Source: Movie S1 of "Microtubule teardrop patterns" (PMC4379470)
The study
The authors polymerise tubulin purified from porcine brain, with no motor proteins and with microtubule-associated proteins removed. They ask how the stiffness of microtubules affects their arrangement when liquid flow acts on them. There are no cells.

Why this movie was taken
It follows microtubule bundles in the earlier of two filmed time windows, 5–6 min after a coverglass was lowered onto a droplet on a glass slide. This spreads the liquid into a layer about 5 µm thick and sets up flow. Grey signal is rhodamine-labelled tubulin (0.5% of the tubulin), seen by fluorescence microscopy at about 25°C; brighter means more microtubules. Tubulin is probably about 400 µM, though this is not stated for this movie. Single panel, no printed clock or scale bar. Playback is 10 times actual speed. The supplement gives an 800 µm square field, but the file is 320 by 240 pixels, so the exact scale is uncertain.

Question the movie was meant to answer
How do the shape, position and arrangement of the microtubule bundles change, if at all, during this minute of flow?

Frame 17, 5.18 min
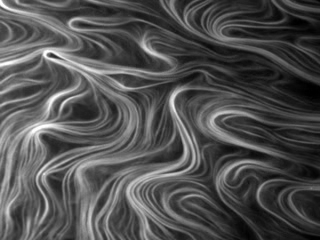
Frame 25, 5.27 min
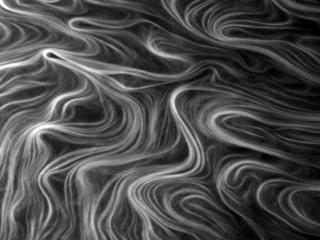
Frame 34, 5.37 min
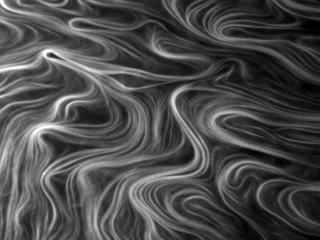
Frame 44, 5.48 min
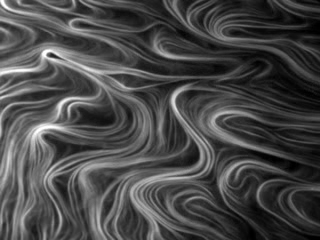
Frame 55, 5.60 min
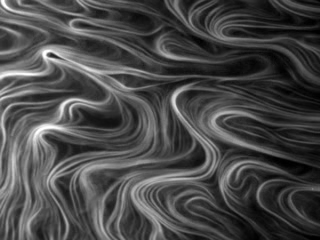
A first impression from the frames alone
Buckles form repeatedly at nearly the same place, as if the passage were a fixed kink generator. Seen: three kinks sharpen within a short stretch just downstream of the held apex. The first forms by about 5.18-5.27 min in strands above the apex, the second at about 5.68-5.72 in the lower arm of the short fold, and the third at about 5.80-5.86 again just above the apex. Each sharpens while drifting downstream; the first two are pulled out and the third is still sharp at the end. The strands differ but the site is almost the same. Established: a slender filament compressed lengthwise buckles when flow slows along its length. Inference: held turns on both sides form a throat, and material leaving it decelerates, so anchor geometry rather than a property of each bundle sets where buckling occurs.

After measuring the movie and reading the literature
Two flow-borne kinks start near one spot
In one movie of a motor-free microtubule solution spreading under glass, two of four sharp bends in a stream rise about half a minute apart at almost the same spot beside a stuck bundle, but the local flow there changes from squeezing to stretching while the stuck bend stays put, so a fixed kink-making spot is not shown.

When a concentrated microtubule solution is squeezed under a coverglass, some bundles stick and others stream past. Does one passage between stuck bundles make kinks again and again? The deciding test, a longer record with tracer beads, cannot be run; the test that could be run, whether strain there is fixed by the anchors, came out against.

Part of the observation holds. Of four bends followed in one stream, two rise at nearly the same place, at x193-195 just beyond the held apex: one present when the movie starts, one beginning near 5.61-5.63 min. Both steepen while drifting downstream; the first is pulled out, the second is still sharp at the end. The reader's middle event is a rounded belly in another strand, 20-25 px further on, and a hairpin forms further along still. So there are two matching events, not three, and one has an unseen origin.

The mechanism is half right. In the first kink the ends approach by 14-23% by every flow method, with contour kept in most, while the strand ahead is static and material behind keeps coming. That is buckling under end-on compression. The hairpin also shortens, though by an uncertain amount and not at this site. The belly's arm lengthens, and the last kink gives +4% to -15% because sliding along a smooth bundle is nearly invisible. So compression is seen in two of four bends, only one of them at the site. The same window goes from compression to strong stretching, then near neutral, then mild stretching, though the held apex hardly moves.

The better account is folding at the edge between a fast jet and held bundles. The still tail beneath both humps may explain their shared start (inference; glass contact is untested). A fixed kink generator is not demonstrated.

The paper pictures this stream in Fig. 3A. The kinks are visible at 15 and 60 s and the belly at 45 s, unremarked; arrows mark accumulation and breaking. It models bending by a transverse load and reports pinning and glass-fixed microtubules, but no compression or recurrence. Movies S2 and S3 show other fields and no recurring site. The nearest paper opened shows fibres buckling where a channel widens; flow buckling of nanotube bundles has also been proposed. What is left is an ordinary, previously unmeasured case of a known kind.

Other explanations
1) Fixed geometric kink generator (first reader): for, 2 kinks start within about 3 px and kink 1 is compressed there; against, only 2 of 4 bends, one of unseen origin; strain in the window reverses with the apex unmoved; a compressive hairpin forms elsewhere. About 0.12.
2) Contact or bump on glass, or a held tail at about x210-220, y80, over which mobile strands hump: for, both humps rise over the same stationary tail, kink 1's foot stays at x212-216 while its tip moves from 205 to 232, and the supplement says glass-fixed microtubules touch flowing ones; against, kink 3's foot later slides from about x219 to 235, and overlap in depth cannot be seen. Compatible with the main reading; about 0.35 as a contributor.
3) Advection of bends made upstream: possible for kink 1; rejected for kink 3, which grows 1.7 to 8.3 px within view.
4) Overall drift, splice or compression artefact: rejected.

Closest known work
Nearest opened: PMC10962939 (relevant passages): microfibres buckle then coil periodically where a narrow channel opens into a wide one, by localised compression with strain rate along the centre line given. Same: flow compression buckles a carried fibre at a fixed place. Differs: engineered walls and continuous fibres. Left as new: only that one bundle among self-pinned microtubule bundles buckles this way, with a second start nearby.
PMC4379470 (source, opened): same kinks pictured in Fig. 3A; bending and breaking attributed to transverse hydrodynamic load; no compression or repeated site.
PMC9044060 (opened at buckling passages): shear-flow buckling of carbon-nanotube bundles proposed; no fixed site.
PMC4657045 (abstract only): microtubules buckle on a compressed elastic bed; no flow.
PMC5687761 (abstract only): bending and buckling of hydrogel filaments in channel flow.

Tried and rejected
Strict transient-bend map missed visible kinks, so its null was dropped; the relaxed one is weak evidence. Flow controls recovered imposed slowing and speeding in sign and roughly in size, also with noise, but do not remove the along-bundle ambiguity. I first took kink 3 as uncompressed; other flow settings gave +4 to -15%, so that was dropped. Ridge tracing failed after f78. 1-D correlations gave mixed or undefined values. The hairpin test agrees in sign only. Micrometres not given: scale and aspect ratio uncertain.

